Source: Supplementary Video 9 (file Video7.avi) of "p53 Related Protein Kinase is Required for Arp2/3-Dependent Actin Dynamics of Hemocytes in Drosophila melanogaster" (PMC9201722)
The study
The authors use Drosophila hemocytes (motile immune cells) to test what the kinase Prpk does in actin dynamics, cell shape and migration, comparing its knockdown with knockdown of the Arp2/3 complex, which nucleates branched actin.

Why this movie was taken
It belongs to a set of pupal migration movies comparing control, Rab35-overexpressing, Prpk-knockdown, Prpk-knockdown plus Rab35, and Arpc4-knockdown hemocytes. Here hemocytes express RNAi against Arpc4 (an Arp2/3 subunit) and GFP under an Hml-Gal4 driver; GFP, shown in grey, marks the hemocytes. The live pupa is 15-20 h after puparium formation. Frames are confocal projections of 15 slices 1 µm apart. The printed clock runs 0 to 30.72 min over 25 frames (about 1.3 min per frame; the caption says 2 min). Single panel; scale bar 50 µm.

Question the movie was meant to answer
How do hemocytes with reduced Arpc4 move within the pupa, how far and how fast?

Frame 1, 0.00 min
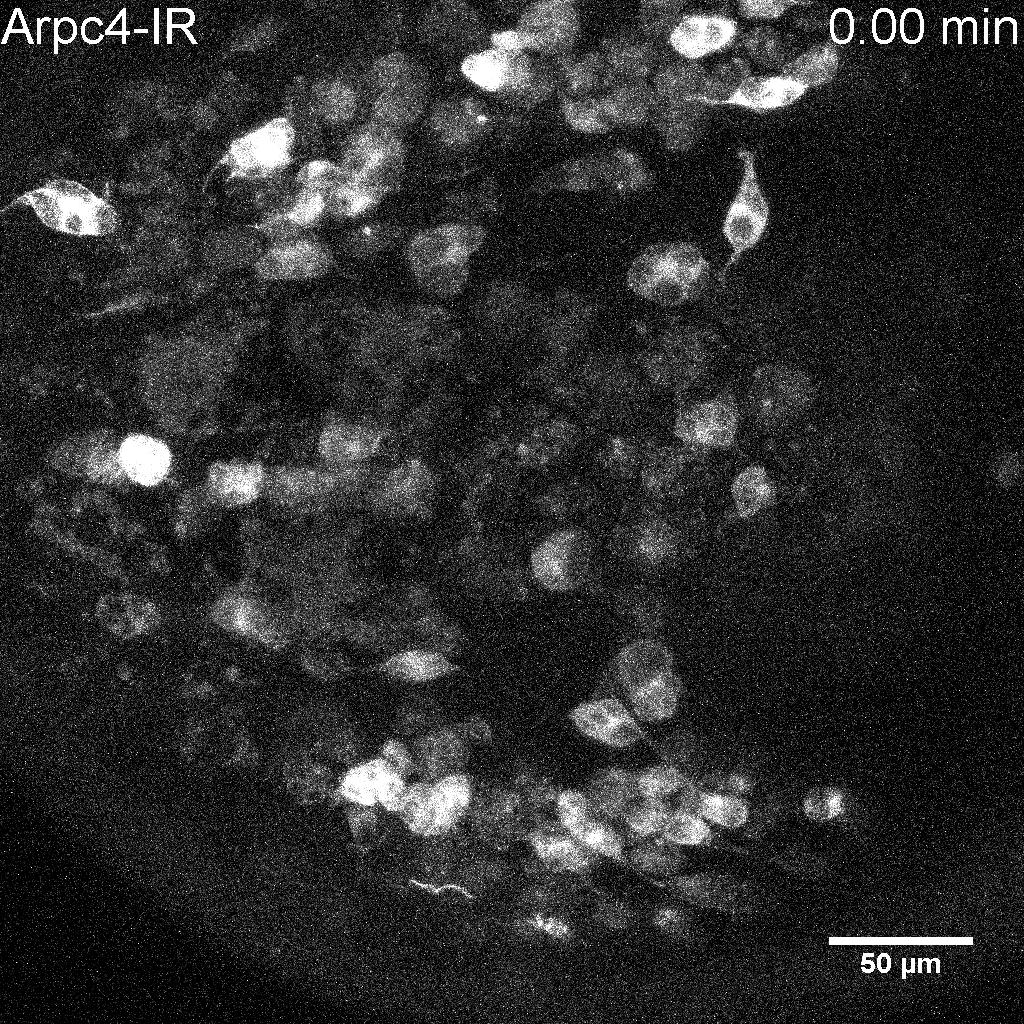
These GFP-marked cells are hemocytes, mostly macrophage-like plasmatocytes, inside a living pupa at the stage when larval tissues are being broken down. From other work, pupal hemocytes are known to become motile around this time, dispersing through the body cavity and engulfing dying tissue (PMC3863427). Control macrophages in prepupae crawl behind broad, fan-shaped lamellipodia (PMC8714073), where Arp2/3, activated by the WAVE complex, nucleates branched actin that pushes the membrane forward. Knocking down Arpc4 should deplete that complex, so the movie tests how much movement survives when branched actin is scarce.

At the start, many hemocytes are compact and rounded, and others are spindles or teardrops drawn out into one or two thin processes, such as the bipolar cell near the upper group, about 45 µm from tip to tip. No cell shows a clear broad lamellipodium, although weak cytoplasmic GFP could miss a very thin sheet. These shapes are compatible with Arp2/3 loss but do not show it, because the companion control movie also contains many round, spindle-shaped and tailed hemocytes. The tapered ends could be protrusions built from unbranched actin or tails that fail to retract; one frame cannot tell. Dark round areas inside several cells are nuclei or, probably in some, phagocytic vacuoles. Many hemocytes crowd into two clusters with fewer between, perhaps reflecting poor dispersal or simply tissue layout. Speed and distance remain unknown until later frames.

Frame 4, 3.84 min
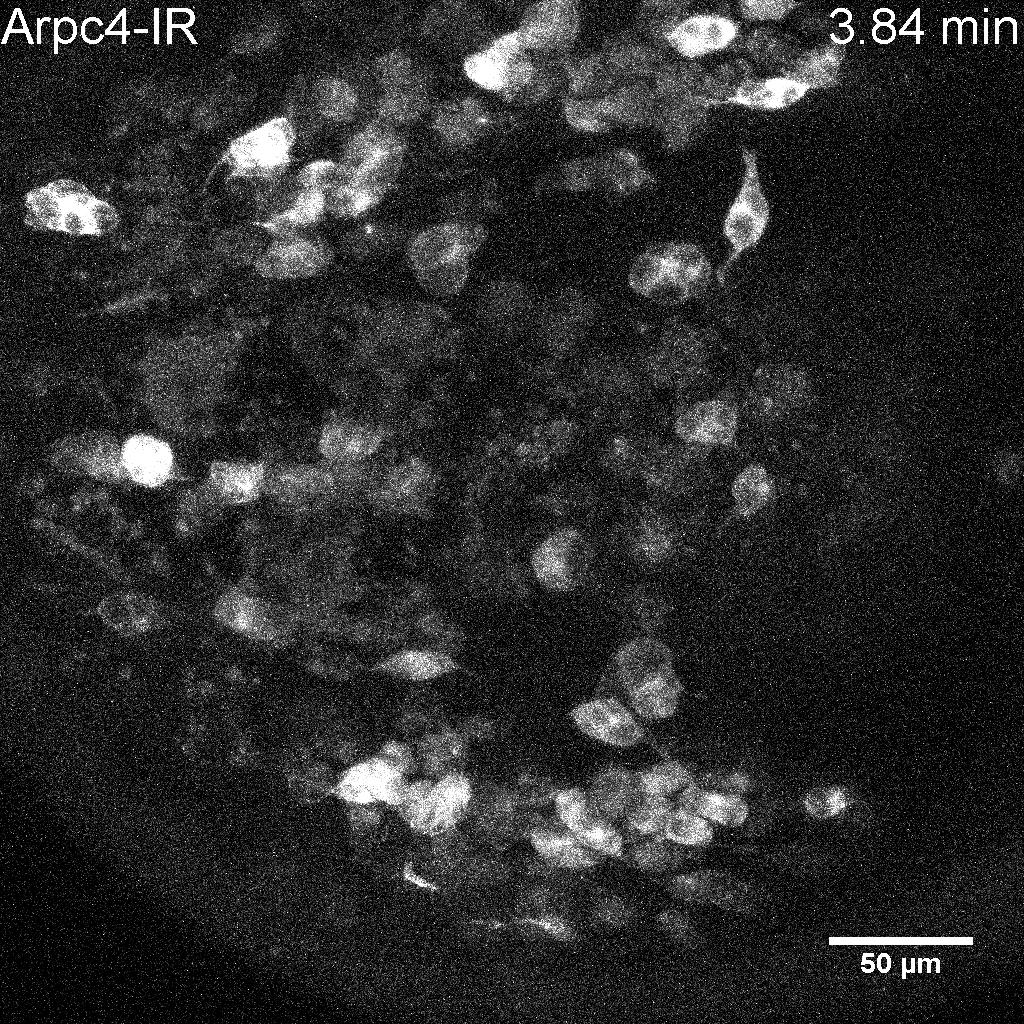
The hemocytes are reshaping their thin processes but hardly moving their bodies. Nearly all can be matched to their starting positions within about 2-3 µm over almost 4 min, and both clusters keep their arrangement.

The clearest event is in the isolated hemocyte at the edge of the upper group: it withdraws its tapered process, at least 9 µm long, step by step until that end is blunt, while its body stays put. So this process, at least, is not a tail that cannot retract. Actomyosin contraction, which does not itself need Arp2/3, could pull it in. Below the lower cluster, another hemocyte lengthens a thin process, and a nearby wavy strand, perhaps a process or cell fragment, shortens and bends. The bipolar cell keeps both ends.

No broad lamellipodium appears. Scarce branched actin could leave extension and retraction uncoupled from travel, but the interval is short and tissue crowding could also hold cells in place.

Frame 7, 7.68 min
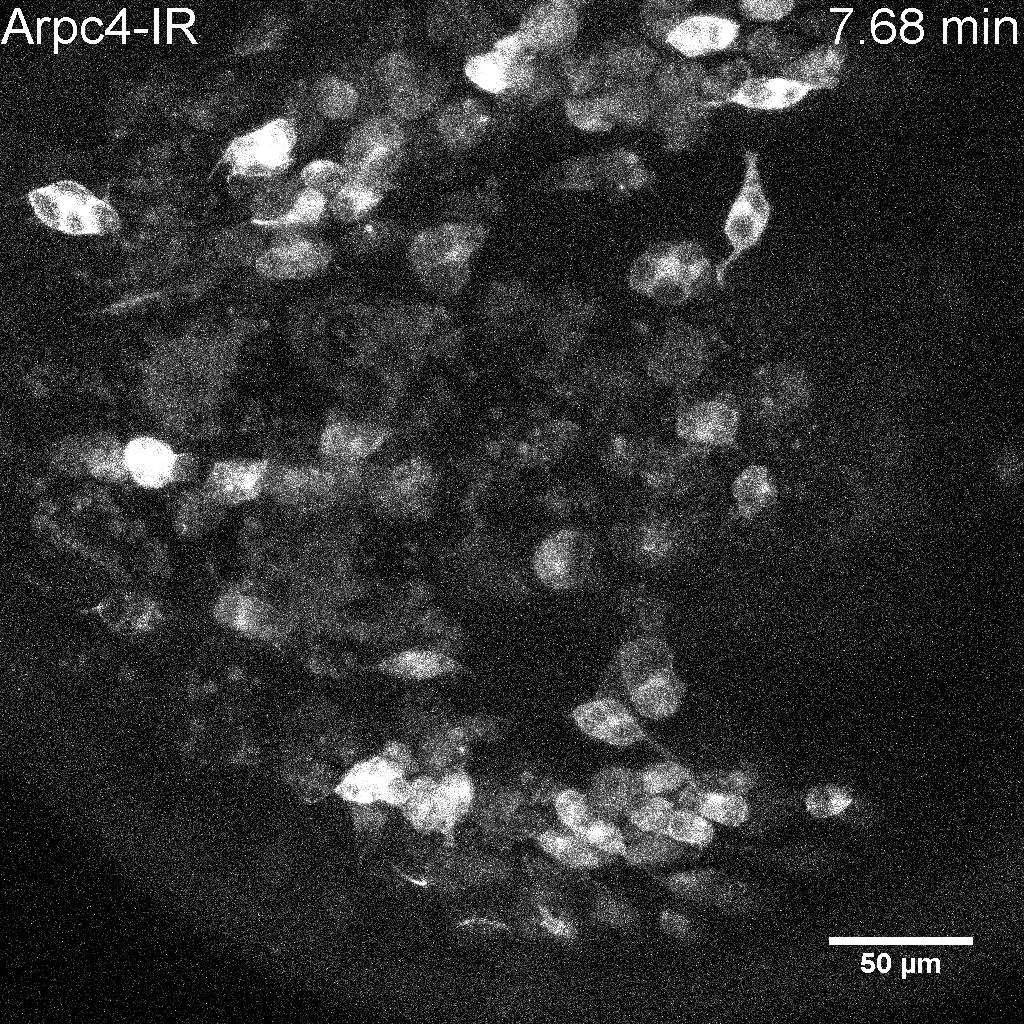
The hemocytes keep reshaping thin processes, and two of them now also push out faint, sheet-like flaps, while nearly all bodies stay anchored. The brightest round cell spreads a thin flap roughly 8 µm long and 10 µm wide from one side between 5.12 and 6.40 min and still holds it at 7.68 min. The isolated cell beside the lower cluster fans out a similar flap, clearest at 6.40 min, and has mostly lost it by 7.68 min. Such flaps look like small lamellipodia, so residual Arp2/3 may still work in some cells, although actin is not imaged and a passing shift in depth could mimic the briefer one.

Narrow processes change too. A hemocyte in the bright pair beside the lower cluster extends a short spike about 5 µm long, and a faint left-hand cell grows a fine process with a ragged tip. The brightest upper-left hemocyte shortens its trailing filament, and the lumpy cell farthest left smooths into a pointed spindle. The teardrop cell's tether keeps spanning the gap to the lower cluster, as it already did by 3.84 min.

Most bodies have shifted by no more than about 2 µm since the start, a net speed below roughly 0.3 µm/min. This two-way remodelling shows that the cells are active; formins or Ena, which build unbranched actin in other cells, could drive the thin extensions. Probably, narrow processes and small flaps gain too little traction to pull the body along, though strong adhesion or confinement remains possible.

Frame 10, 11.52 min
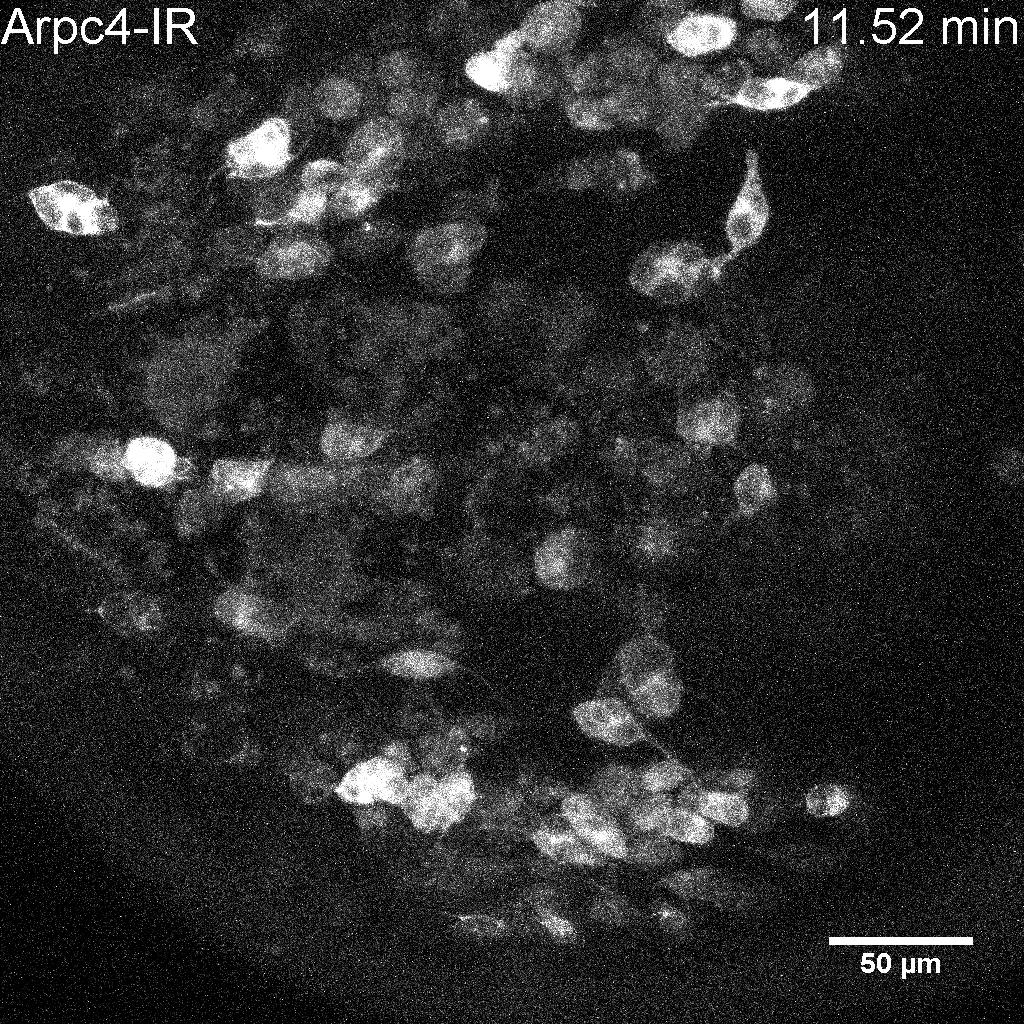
The hemocytes still cycle thin processes in place: projections grow, bend and disappear within minutes, while nearly all bodies stay within about 2 µm of where they started.

The spike on the bright pair beside the lower cluster lengthens and swings sideways, then is almost entirely withdrawn by 11.52 min, so it never becomes a leading edge that pulls its cell along. The brightest upper-left hemocyte withdraws nearly all of its long trailing filament by 10-12 min, and the faint left-hand hemocyte shortens its fine process. Meanwhile, the spindle-shaped cell above the bright pair sends out a very fine process 10-15 µm long. The brightest round cell keeps a protrusion on the side where its flap spread, now shorter and denser, while its body has shifted only slightly more than its neighbours. The bipolar cell's lower end bends onto its rounded neighbour and appears to touch it by 10.24 min, though overlap in the projection could mimic contact.

This turnover suggests that actin assembly and contraction remain active, and that the failing step is probably stable anchorage or conversion of protrusion into traction. The teardrop cell's lasting tether fits adhesion holding some cells instead. The small wavy strand vanishes, perhaps by retracting or leaving the imaged depth.

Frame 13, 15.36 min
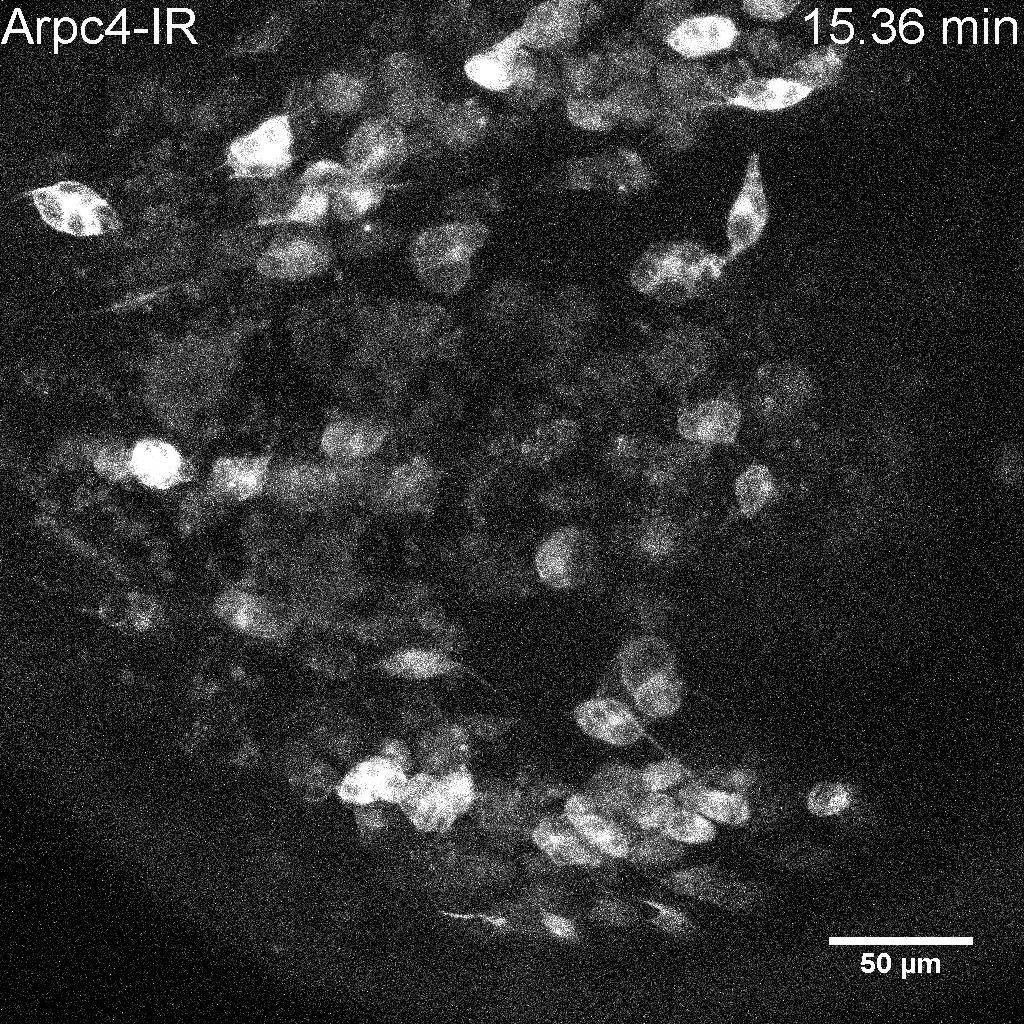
The hemocytes are extending more fine processes than they withdraw over this interval, yet their bodies still barely travel. The far-left spindle sends a thin process at least 5 µm outward while its body stays put. A hemocyte in the upper-left group grows a faint, straight process roughly 10 µm or more long, and the thin strand below that group lengthens. At the edge of the upper cluster, a bright spindle starts a second process about 10 µm long beside its older one. Beneath the lower cluster, two small hemocytes now show long, wavy or angled filaments. The spindle above the bright pair keeps its fine process, so some extensions outlast the earlier spike.

One modest exception to the stillness is the brightest round cell, which creeps about 2 µm toward its small protrusion. Probably, residual Arp2/3, adhesion or contraction can pull a body forward slowly; the tissue's common drift is only about 0.3 µm over this interval, too little to explain it.

The bipolar cell remains against its neighbour while its other end tapers more sharply. That could mean the cell is being stretched, but nothing here shows that either end is attached. Persistence without travel suggests that process stability alone is not enough; broad traction may be what is lacking.

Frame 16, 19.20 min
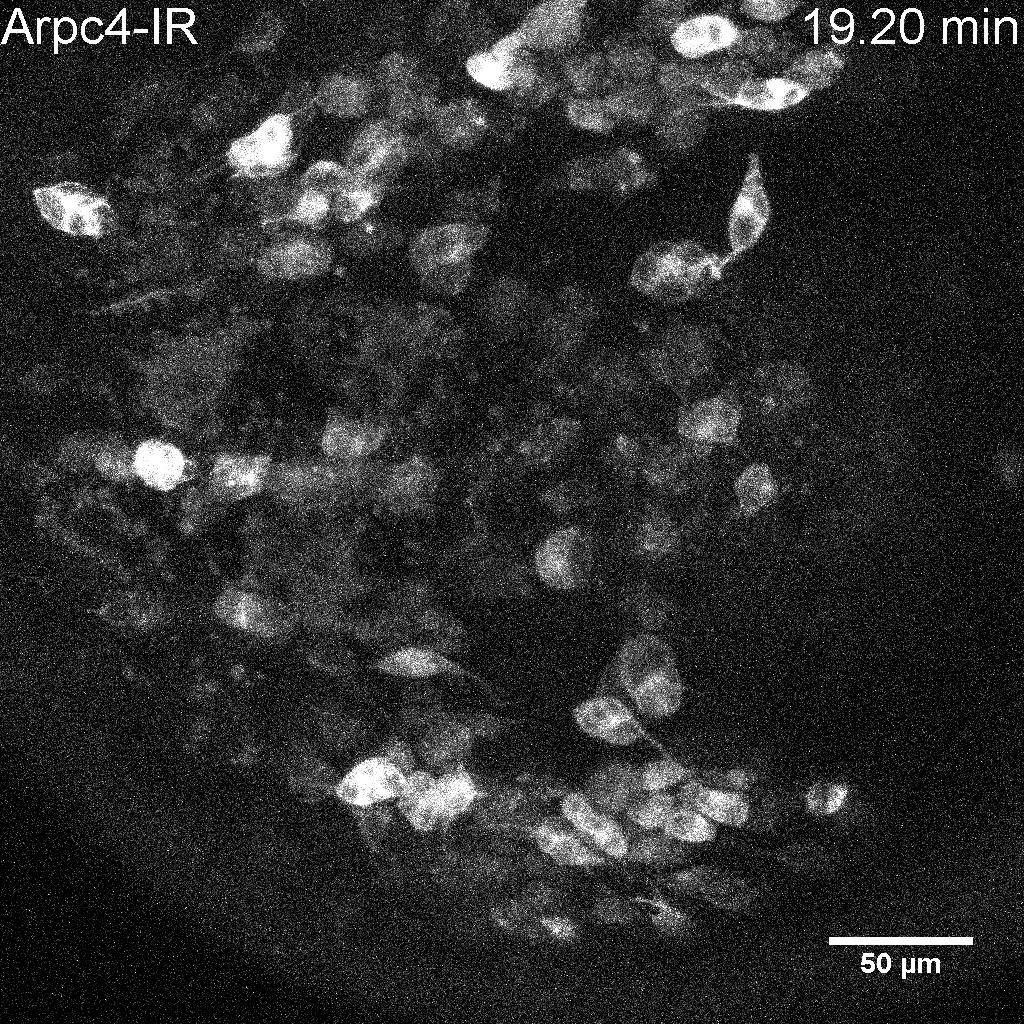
The hemocytes now pull back several processes, again without their bodies following, while a few others keep growing. The small cell beneath the lower cluster reels in its wavy filament: its total length falls from about 24 µm to 12 µm by 17.92 min, and by 19.20 min only a short, blurred body remains. Such fast shortening suggests tension or contraction reeling in a weakly anchored process, although drift in depth could add to the fading. In the upper-left group, one cell also withdraws its thick taper, roughly 14 µm long, and its neighbour's faint straight process is no longer distinct. The far-left spindle loses its outward process.

Other processes persist or grow: the brightest upper-left hemocyte extends a straight process about 12 µm long that reaches a faint round neighbour, the spindle above the bright pair keeps its filament, the teardrop cell stays tethered, and a small hemocyte under the pair tapers downward. Anchorage therefore probably varies from process to process.

The brightest round cell creeps another 1.3 µm or so in the same direction, about 0.35 µm/min. Its repeated shift while most hemocytes share only a slow common drift favours slow crawling, perhaps using residual Arp2/3 or an Arp2/3-independent mechanism. The spindle above the bright pair also begins to edge away from its filament, by about 1.5 µm.

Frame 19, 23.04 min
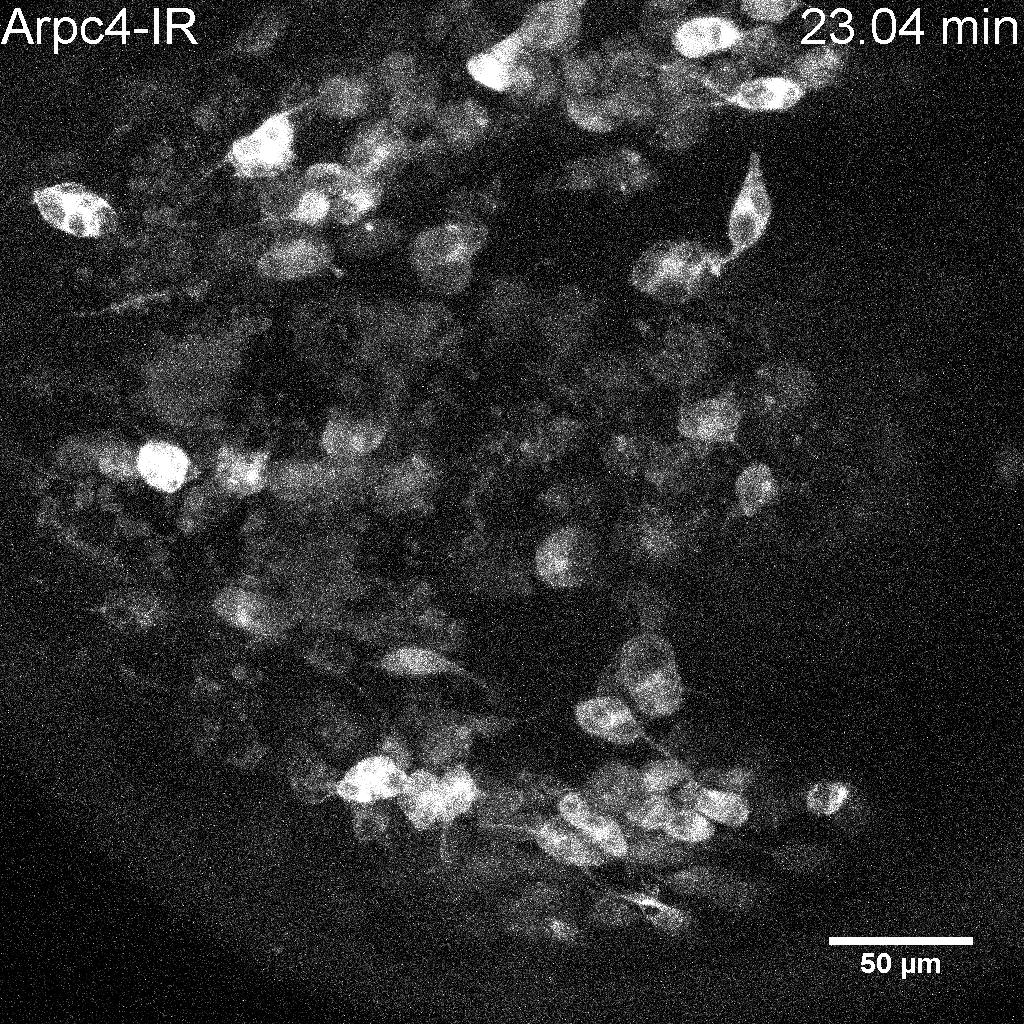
The hemocytes enter another bout of process extension, still largely without displacing their bodies. The most striking growth is at the edge of the upper cluster, where the bright spindle's second process lengthens from roughly 10 µm to more than 25 µm and passes between or over its neighbours. Within about 2.5 min, the right-hand cell of the bright pair grows a thin process from its underside, roughly 13 µm long and curved at its tip. Beneath the lower cluster, the right-hand small hemocyte extends its process to about 13 µm, across a faint neighbour. The brightest upper-left hemocyte has clearer thin processes at opposite ends, while the small cell beneath the pair loses its downward taper and rounds up.

A hemocyte at the margin of the lower cluster shows a straight process about 20 µm long that brightens abruptly by 21.76 min. A faint trace already lay along the same line at 19.20 min, so an existing process rising into the imaged depth is likelier than sudden growth.

The brightest round cell advances another 1.3 µm or so, much as before, while its small front protrusion shrinks. Long processes can therefore form here without productive travel, probably because they lack broad, sustained traction.

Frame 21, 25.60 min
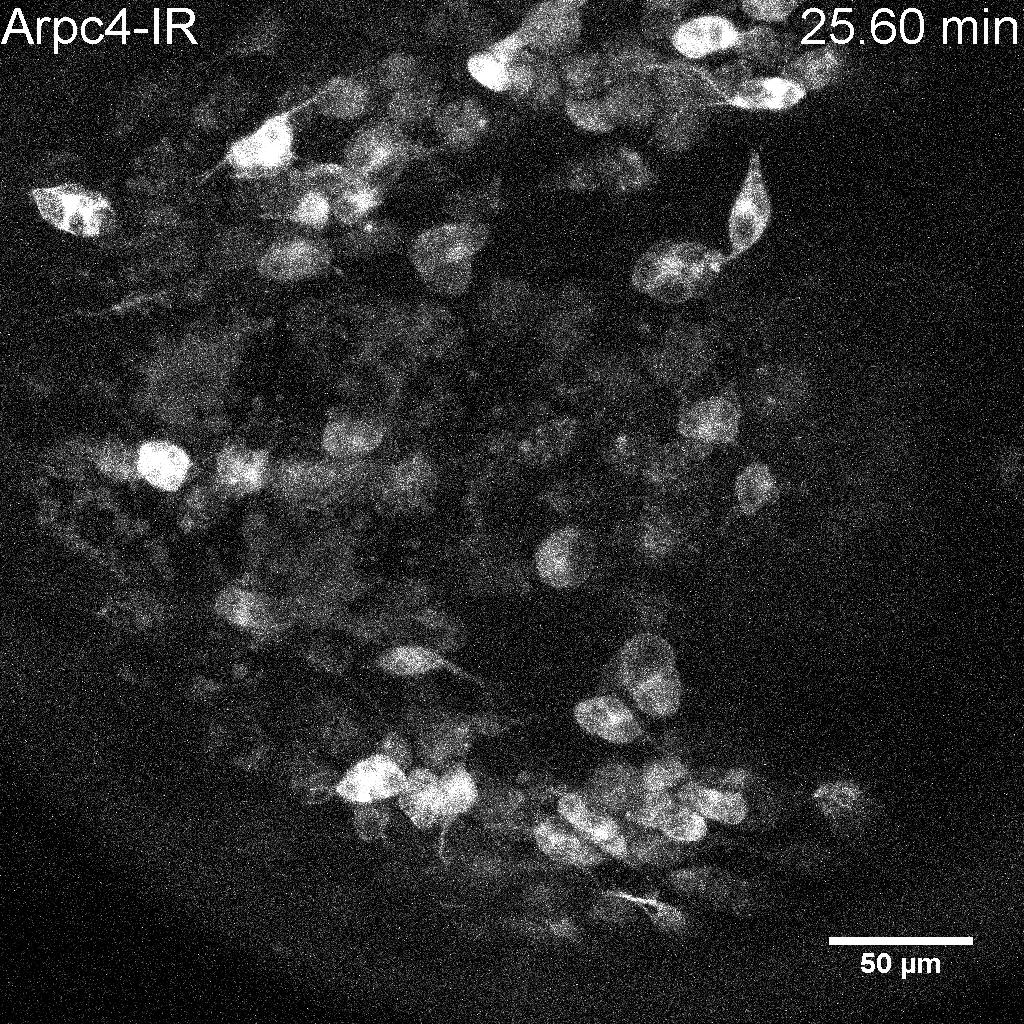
The hemocytes mostly lengthen or keep their thin processes, while their bodies stay within about 1-2 µm. The long process of the bright spindle at the edge of the upper cluster reaches about 30 µm, and the right-hand small hemocyte beneath the lower cluster also lengthens its process. The brightest upper-left hemocyte lengthens its opposing processes, one reaching a faint round neighbour, perhaps pulling against itself. The straight process at the lower cluster's margin fades. The teardrop cell's long-lasting tether is unchanged at 24.32 min and then dims by 25.60 min, while the body neither recoils nor moves forward; without recoil, a small change in depth explains this as well as release does.

The isolated hemocyte beside the lower cluster changes most. Between 23.04 and 24.32 min its brightest half abruptly disappears, leaving a dimmer body with a ragged lower edge and a faint skirt. The cell's overall outline does not clearly enlarge, so true spreading is doubtful. More probably the cell tilted or shifted in depth, or a bright neighbour overlapping it left the imaged volume.

The brightest round cell has lost its visible front protrusion by 24.32 min and stops creeping, which suggests that the slow crawl depended on that protrusion.

